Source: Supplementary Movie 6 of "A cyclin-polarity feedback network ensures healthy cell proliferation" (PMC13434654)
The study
The authors use Saccharomyces cerevisiae carrying charge-swap mutations in Bem1 (scaffold) and Cdc24 (activator of the GTPase Cdc42) at sites that bind anionic lipids of the plasma membrane. They ask how this affects cell polarity and cell cycle progression.

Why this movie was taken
It follows a mitotic marker and the spindle poles in live, unsynchronised cells. Panel A: wild type. Panels B and C: two fields of the bem1-lip cdc24-lip double mutant. Magenta: Clb2-sfGFP, the M-phase cyclin. White: Spc42-yomKate2, marking spindle pole bodies (SPBs). Grey: transmitted light (DIC), showing cell outlines. Fluorescence is a maximum-intensity projection of a spinning-disk z-stack. Clocks are hours:minutes; B and C run from 0:00 to 4:10, about 5 min per frame judging by the frame count, while A reads 3:00 in the last frame. What time zero marks is not stated in the text available. Scale bar 5 µm.

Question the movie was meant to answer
When do Clb2 signal, SPB separation and bud emergence occur relative to one another in wild-type and mutant cells?

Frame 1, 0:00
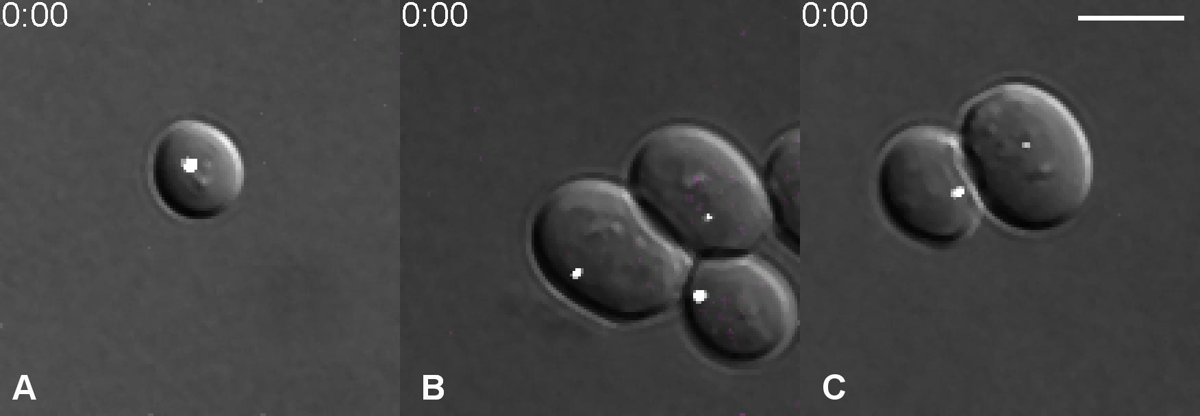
These budding yeast cells run two programmes in G1 that must be kept in step. In normal cells, G1 Cdk activity helps Cdc24 activate Cdc42 at one cortical site, with Bem1 holding the activator there, and a bud emerges. Meanwhile the spindle pole body (SPB), embedded in the nuclear envelope, duplicates; the two poles later separate to build a spindle, and Clb2 accumulates in the nucleus before mitosis and is destroyed at exit. The bem1-lip cdc24-lip cells have weakened lipid contacts in the scaffold and activator, so the test is whether SPB separation and Clb2 proceed on time when polarity may be impaired.

The cells now look like G1: none shows a clear bud, each well-framed cell carries one Spc42 focus, and Clb2 shows only faint scattered specks with no nuclear accumulation. A single focus could still be a duplicated pair lying side by side. The touching mutant cells are probably recently divided relatives. Their smaller members have brighter SPBs than some larger neighbours, perhaps because daughters inherit the older pole, with more matured fluorophore. Several mutant cells are already larger than the lone wild-type cell, consistent with prolonged growth before budding, though one frame cannot show that.

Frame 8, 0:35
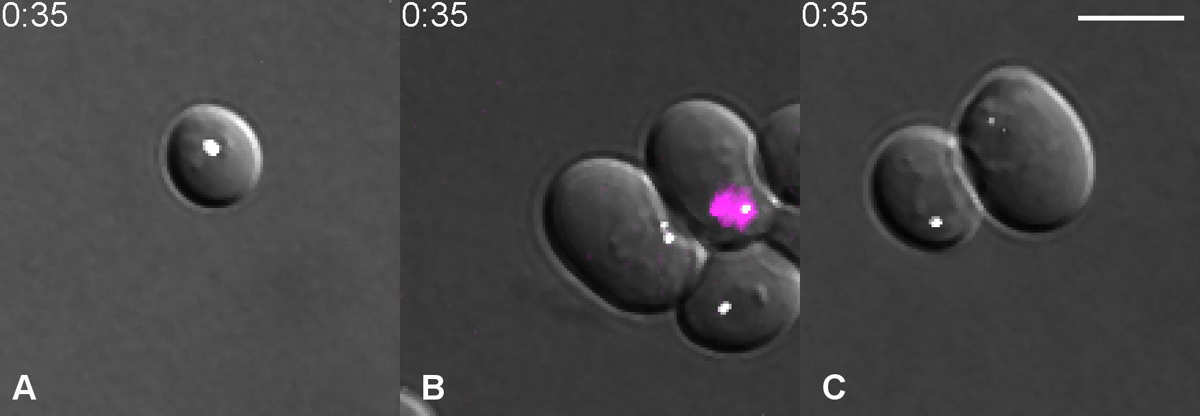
Two mutant cells in panel B have left the quiet G1-like state, by different visible routes. The upper cell keeps the normal order: the corner beside its neighbours bulges outward from 0:15, probably a new bud, and by 0:25 a bud-like outline extends from it, mostly off-field. Its Clb2 is only a faint haze at 0:20 and fills a compact, probably nuclear, patch by 0:35. This steep rise fits the known positive feedback in which Clb2-Cdk boosts transcription of its own gene cluster. Its Spc42 still forms one focus beside the patch, so pole separation is not resolved, though poles stacked along the viewing axis would look the same in projection.

The left cell shows a bright and a dim Spc42 focus, about 1 µm or less apart from 0:25, without nuclear Clb2 or an unmistakable bud. The dim partner is probably the newer pole. Earlier cyclins may suffice for this step. Panel C's large cell may be following: two very faint foci lie less than 1 µm apart at 0:35, but one dim frame is weak evidence.

The wild-type cell enlarges slightly but remains unbudded, with one focus and no Clb2.

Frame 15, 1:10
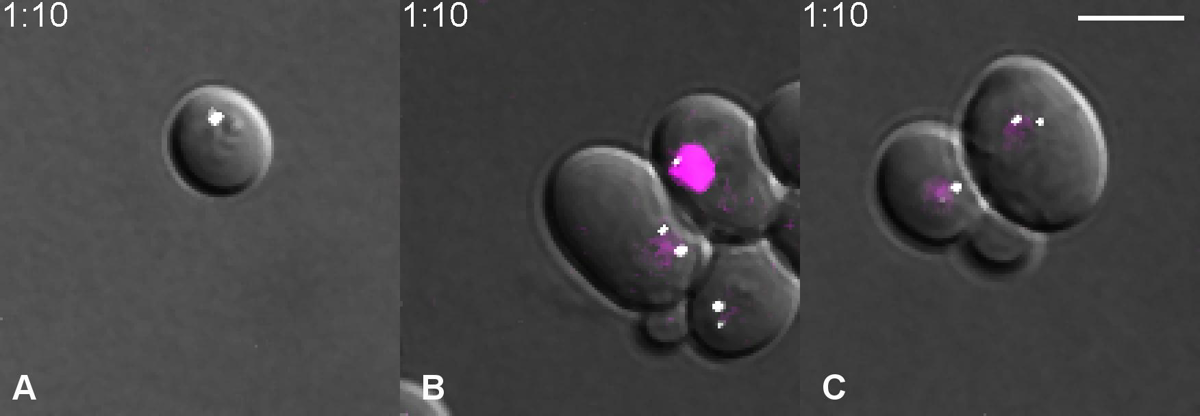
The mutants' polarity and nuclear programmes now run in different orders from cell to cell. The left cell in panel B separated its poles by 0:25 and gathers faint Clb2 beside them from about 0:55, with no bud that is clearly its own. The large cell in panel C shows poles about 1 µm apart from 0:40 and weak Clb2 from 1:05, yet no visible bud. Its smaller neighbour keeps the normal order: a bud by 0:50, a possible dim second pole at 1:00, and Clb2 only from 1:05 to 1:10. Another bud appears at 0:55 in the cleft between panel B's left and lower-right cells. The lower-right cell resolves its poles at 1:05, so the bud may be part of its own normal sequence, but ownership is not yet clear. Weakened Cdc42 activation may therefore delay budding variably while the Cdk-driven nuclear cycle proceeds.

The upper cell in panel B, which had probably budded first, enters anaphase. Two poles flank its Clb2-filled nucleus by 0:45 to 0:50, one of them leads the nucleus through a narrow neck by 0:55, and the nucleus has divided by 1:05. The retained nucleus stays Clb2-rich, so cyclin destruction is incomplete.

The wild-type cell remains unbudded, without Clb2.

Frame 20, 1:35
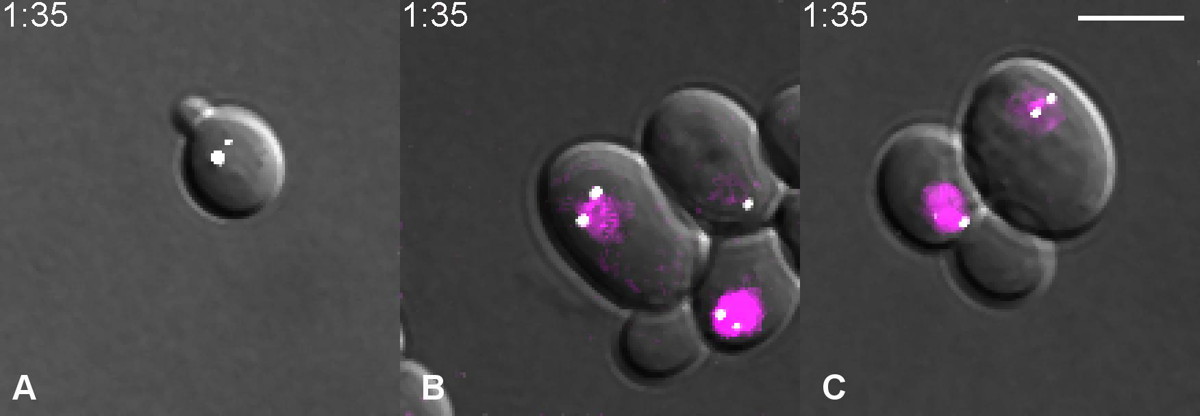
Wild-type polarity now gives the reference order: the cell starts a bud by 1:25, and its two SPBs resolve at 1:35, still without Clb2 accumulation.

The upper mutant cell in panel B exits mitosis. Its nuclear Clb2 collapses between 1:10 and 1:25, consistent with APC/C-driven destruction, leaving one pole and a faint haze.

Its lower-right neighbour, poles already apart, takes Clb2 from traces at 1:15 to a filled nucleus by 1:35. The left cell holds weaker, slowly rising Clb2 while its nucleus and paired poles travel away from the growing bud between the two cells. The bud therefore probably belongs to the lower-right cell, whose nucleus lies on that side, leaving the left cell unbudded.

In panel C, the large cell likewise keeps separated poles, weak Clb2, a wandering nucleus and no visible bud, while its budded neighbour's Clb2 rises strongly. Perhaps the Swe1 morphogenesis checkpoint restrains Clb2-Cdk feedback in unbudded cells. Pole separation could still proceed, because Swe1's phosphorylation of Cdc28 on tyrosine 19 is thought to inhibit Clb1 to Clb4 complexes but probably not Clb5 and Clb6 (PMC2865516).

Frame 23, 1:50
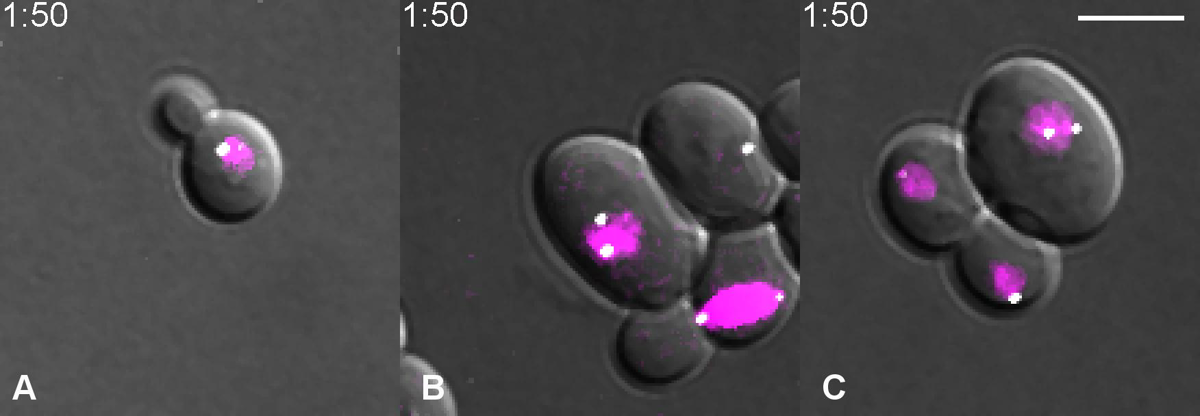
Wild type completes the reference order. Its bud enlarges, and Clb2 enters the nucleus at 1:45 to 1:50, about 10 minutes after its poles resolved and 20 minutes after budding.

In panel C, the budded mutant runs anaphase normally. Its brighter, probably older pole leads the nucleus into the neck at 1:40, the nucleus stretches across at 1:45, and two masses separate by 1:50. Each mass holds less Clb2, consistent with partition plus the first, partial wave of APC/C-Cdc20 destruction.

In panel B, the lower-right cell's nucleus, still Clb2-rich, abruptly elongates along a spindle of about 4 µm, its brighter pole aimed at the contested bud's junction. This strongly supports that bud being its own, leaving the left cell unbudded.

Yet that left cell's nuclear Clb2 climbs clearly while its poles stay about 1.5 µm apart, and panel C's large unbudded cell gains a little too. Any Swe1 restraint therefore delays rather than prevents Clb2 accumulation, and may act mainly on Cdk activity, which this reporter cannot show.

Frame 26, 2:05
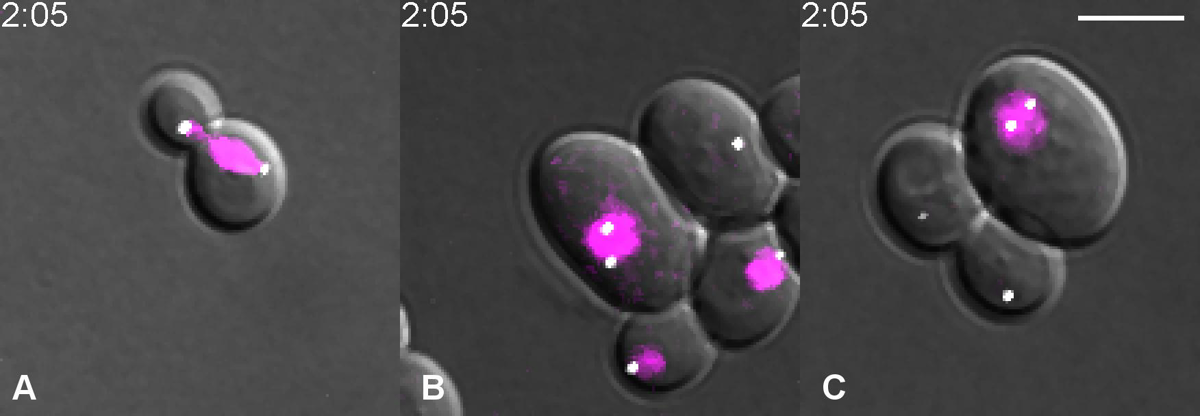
Budded cells of both genotypes pass through mitosis quickly, while unbudded mutants hold Clb2 without elongating their spindles. The wild-type nucleus fills with Clb2 by 1:55, its brighter pole reaches the neck at 2:00, and anaphase carries that pole into the bud by 2:05, about 20 minutes after Clb2 appeared.

In panel B, the lower-right mutant's nucleus threads into the contested bud at 1:55, which settles ownership: the left cell is unbudded. By 2:05 the bud's nucleus has lost more Clb2 than the mother's, perhaps because mitotic exit signalling, known to favour the bud-directed pole, activates destruction there first. Panel C's dividing pair loses its nuclear Clb2 by 2:05, about 20 minutes after anaphase began, so destruction works in this mutant.

The left cell in B and the large cell in C keep nuclear Clb2 and short spindles that turn without settling on an axis, as expected with no bud neck to orient them. This fits a pre-anaphase delay, possibly through Swe1 inhibiting Clb2-Cdk.

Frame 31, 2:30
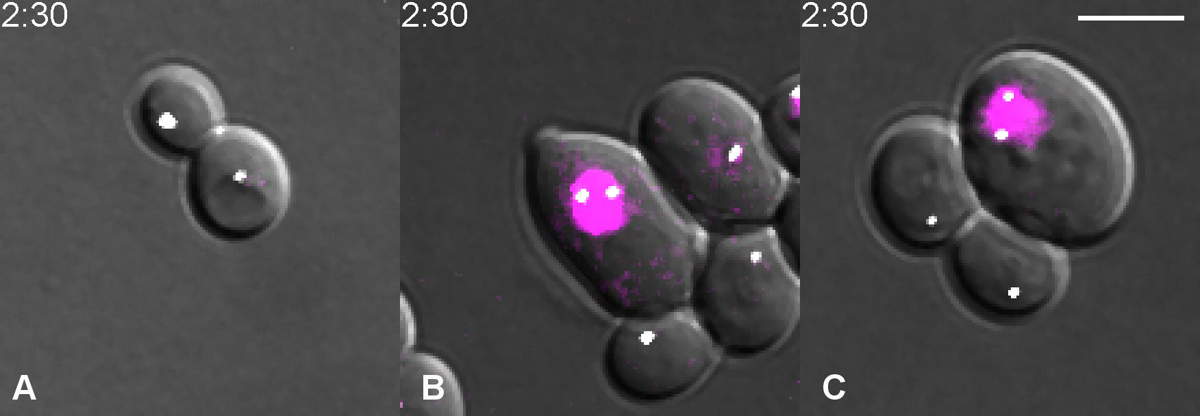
The left mutant cell in panel B may finally be polarising, long after its nucleus prepared for mitosis. Its Clb2 keeps rising, its nucleus shifts toward the upper end by 2:25, and that end sharpens into a small point at 2:30, probably a bud starting about two hours after pole separation. One frame cannot exclude a simple change of shape. Its spindle remains about 1.5 µm and is not aimed at the point. Panel C's large cell stays unbudded with Clb2; its poles merge briefly at 2:25, probably because the turning spindle lies along the viewing axis.

Wild type exits mitosis: its nuclei separate by 2:10, Clb2 fades sharply by 2:20, and only a trace remains in the mother at 2:25. Panel B's dividing pair also clears Clb2 by about 2:20, bud first. The slight bud lead in wild type suggests that this order is not mutant-specific.

Panel B's upper cell, which exited by 1:25, regains faint Clb2 beside an elongated SPB signal, apparently re-entering the cycle without a visible bud.

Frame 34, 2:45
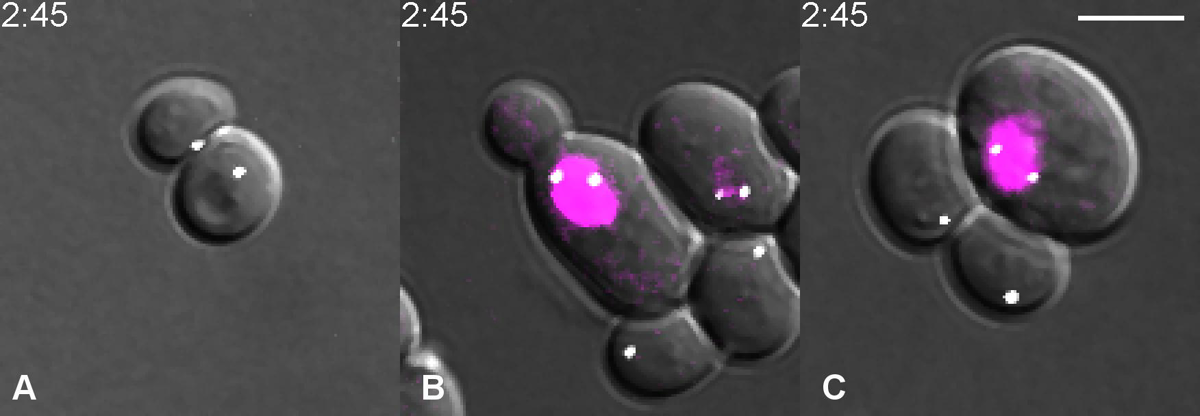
The left mutant cell in panel B does bud, which confirms that it inverted the wild-type order: its poles separated by 0:25, nuclear Clb2 climbed clearly by 1:50, and a bud appeared only at about 2:30. So the mutant can still polarise, though very late. The point becomes a round bud about 2 µm wide by 2:35 and over 3 µm by 2:45, growth probably helped by the large mother and by Clb2-Cdk, known to favour isotropic expansion. The Clb2-filled nucleus moves toward the neck with one pole leading, presumably drawn by astral microtubules that now have a target. The spindle remains below 2 µm, so anaphase has not begun.

Panel B's upper cell resolves two poles by 2:40 with weak Clb2 and no visible bud, repeating the uncoupling. Panel C's large unbudded cell keeps Clb2 and a short, turning spindle.

The wild-type daughter pivots against its mother by 2:35, probably as the septum is cut; both are Clb2-free with single SPBs, as in G1.

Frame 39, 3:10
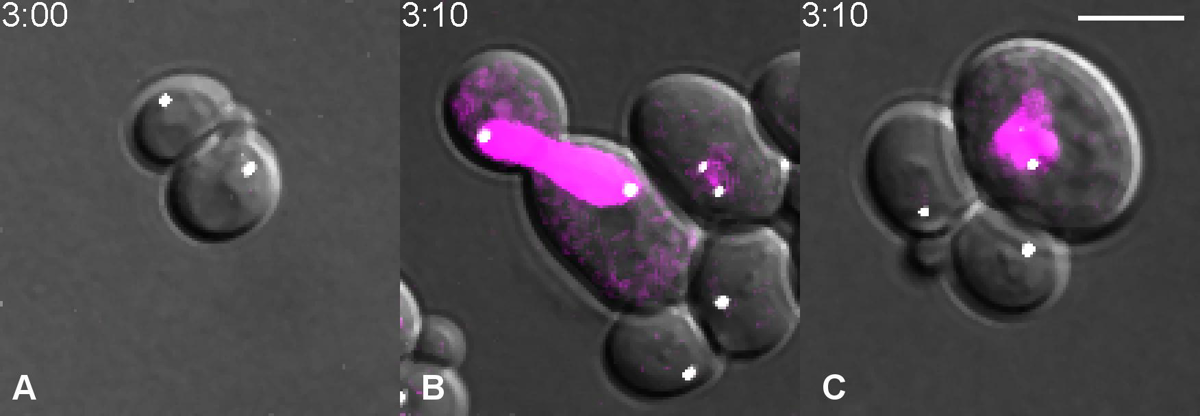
Bud formation is followed by completion of the delayed spindle's work: panel B's left mutant cell enters anaphase. One pole reaches the neck at 2:50, backs off, and returns by 3:05. By 3:10 the spindle has stretched from about 2.5 to 7 µm, threading the still Clb2-rich nucleus into the enlarged bud. Anaphase follows bud emergence by about 40 minutes, as in wild type, but pole separation by about 165 minutes rather than 30. The spindle was therefore probably competent but waiting, consistent with a bud-dependent brake such as Swe1, which is known to delay mitosis when budding fails (PMC7876276).

Panel C's large unbudded cell still waits, though its spindle has lengthened from about 2 µm to nearly 3 µm at 2:50 and 3:00. Its Clb2-filled nucleus grows a dimmer irregular extension, possibly the envelope flare known from mitotic delays (PMC10298490). Panel B's upper cell also stays unbudded, with separated poles and weak Clb2.

Other mutants bud first: one beside panel C's large cell by 3:05, probably the left neighbour, with one SPB focus and no Clb2.

Wild type's record stops at 3:00, still without Clb2; a bump by the division site may be a new bud.

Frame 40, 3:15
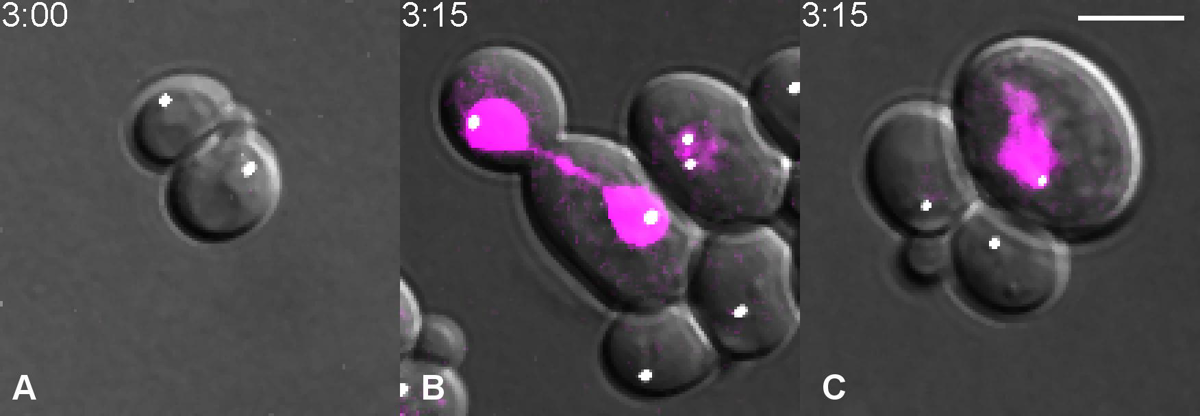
The late-budding mutant in panel B carries anaphase almost to nuclear division, so its long wait has not damaged spindle elongation or nuclear partition. The poles move from about 7 to 9.5 µm apart, and the nucleus goes from a broad dumbbell to one lobe in the mother and one in the bud, joined by a Clb2-containing thread with a small swelling. Similar midzone bulges are known in other late-anaphase yeast nuclei, which divide inside an intact envelope. Both lobes stay saturated with Clb2, so any loss there cannot be judged. The cytoplasmic haze thins in mother and bud, perhaps the start of APC/C-Cdc20 destruction.

Panel C's large unbudded cell lengthens its nuclear extension to make a mass about 5 µm long. The only resolved Spc42 focus sits at the opposite end, so this is probably a growing envelope flare rather than anaphase. Panel B's upper cell keeps weak Clb2 and poles about 1 µm apart, still unbudded.

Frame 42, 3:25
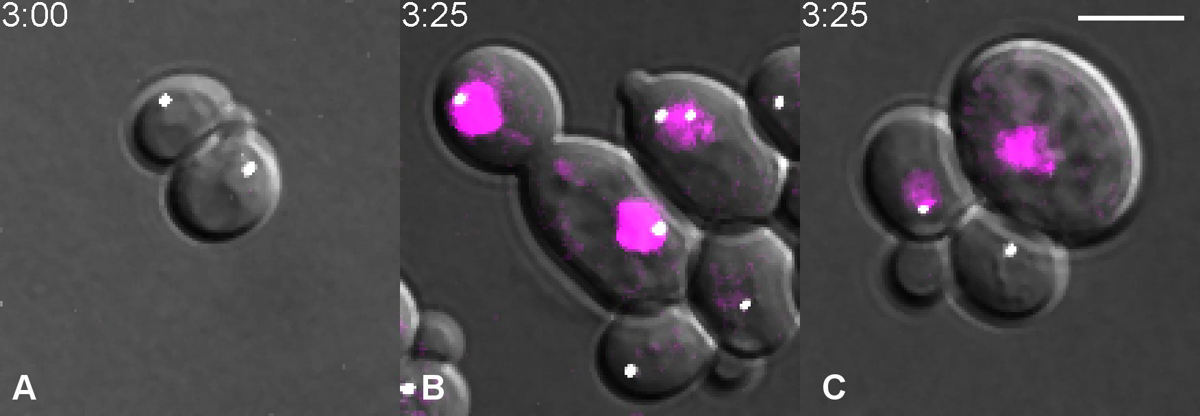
The late-budding mutant in panel B completes nuclear division: the Clb2-containing thread fragments by 3:20, and two rounded nuclei remain by 3:25, their poles about 11 µm apart. Both nuclei shrink but stay Clb2-rich, while faint remnants persist on either side of the neck.

The upper cell now repeats the inverted order, with a small bud emerging at 3:25, about 45 minutes after its poles resolved. Its nuclear Clb2 rises, and its short spindle swings until one pole faces the bud side, perhaps through new astral contacts.

Other mutants keep a near-normal order. Panel C's left neighbour accumulates nuclear Clb2 from 3:20, about 15 minutes after budding, which strengthens its claim to that bud. In panel B, a bud appears by 3:20, probably from the lower-right cell, before faint Clb2.

Panel C's large unbudded cell loses its nuclear extension, so the flare I proposed was transient at most. Its Clb2 patch shrinks and dims, suggesting destruction without budding, but its SPBs also vanish, so the nucleus may have left the imaged depth.

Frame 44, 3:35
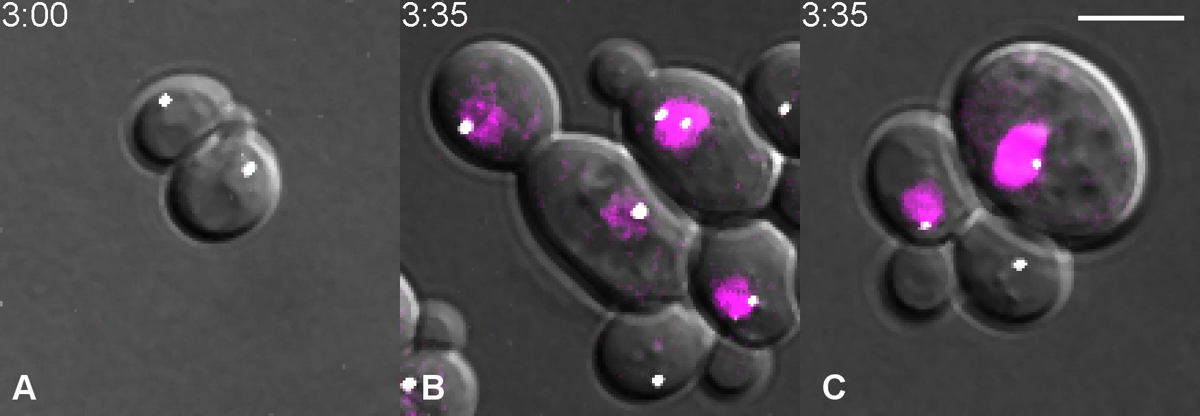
The late-budding mutant in panel B now exits mitosis. Clb2 falls together in mother and bud nuclei, from saturated at 3:25 to faint patches at 3:35, about 25 minutes after anaphase began. That is close to the 15 to 20 minutes in wild type, so the delay lay before anaphase, and APC/C-driven destruction works once the spindle has segregated. No clear bud-first lead appears here.

Panel B's upper cell grows its bud from about 1 to 3 µm while Clb2 fills its nucleus, after about an hour of weak signal. Budding might release a brake on Clb2-Cdk feedback, but this cell's Clb2 had already nearly doubled between 3:05 and 3:20, before the bud was visible, and the left cell also accumulated Clb2 unbudded. The slow rise may thus simply have reached its steep phase. Its poles remain about 1 µm apart. The lower-right cell again follows wild-type order, filling with Clb2 about 15 minutes after its bud appeared.

Panel C's large unbudded cell regains a bright Clb2-filled nucleus and an SPB focus at 3:35. The earlier dimming was therefore probably the nucleus leaving the imaged depth, not destruction, and its mitotic delay continues.

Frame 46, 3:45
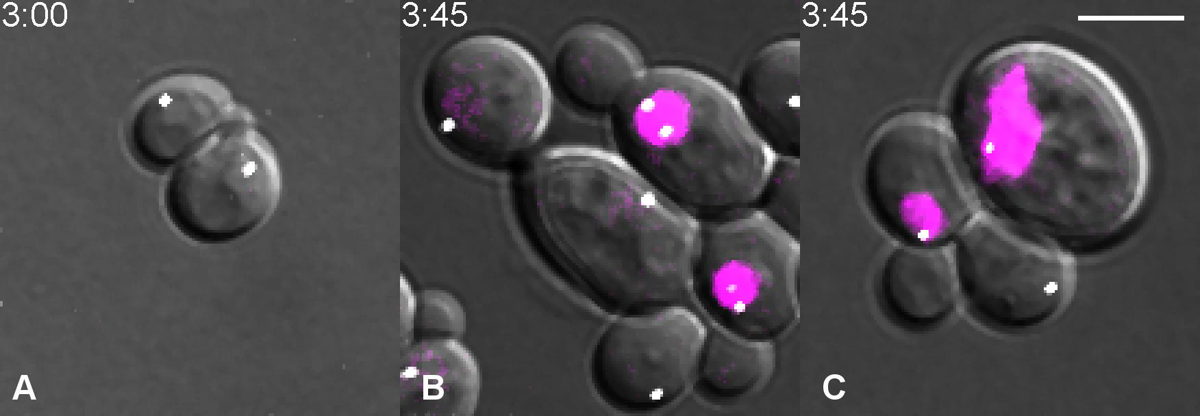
Panel B's late-budding mutant completes mitotic exit and probably divides. Clb2 falls to traces in both nuclei by 3:45, each with one SPB, and from 3:40 the former bud shifts and pivots against its mother, opening a cleft between them. That is about 30 minutes after anaphase, as in wild type, so this cell's delay again lies upstream of spindle elongation.

Its budded neighbours stay before anaphase. Clb2 saturates the upper cell's nucleus as its bud nears 4 µm, with one pole toward the bud. The lower-right cell resolves a second SPB focus from 3:40, only about 1 µm from the first. Panel C's left neighbour gains Clb2, its SPB beside the neck.

Panel C's large cell remains unbudded. Its Clb2-rich nucleus becomes two-lobed at 3:40, then extends to nearly 6 µm. The single resolved SPB lies on its flank, favouring renewed envelope deformation over ordinary anaphase, though spindle elongation within the mother remains possible.

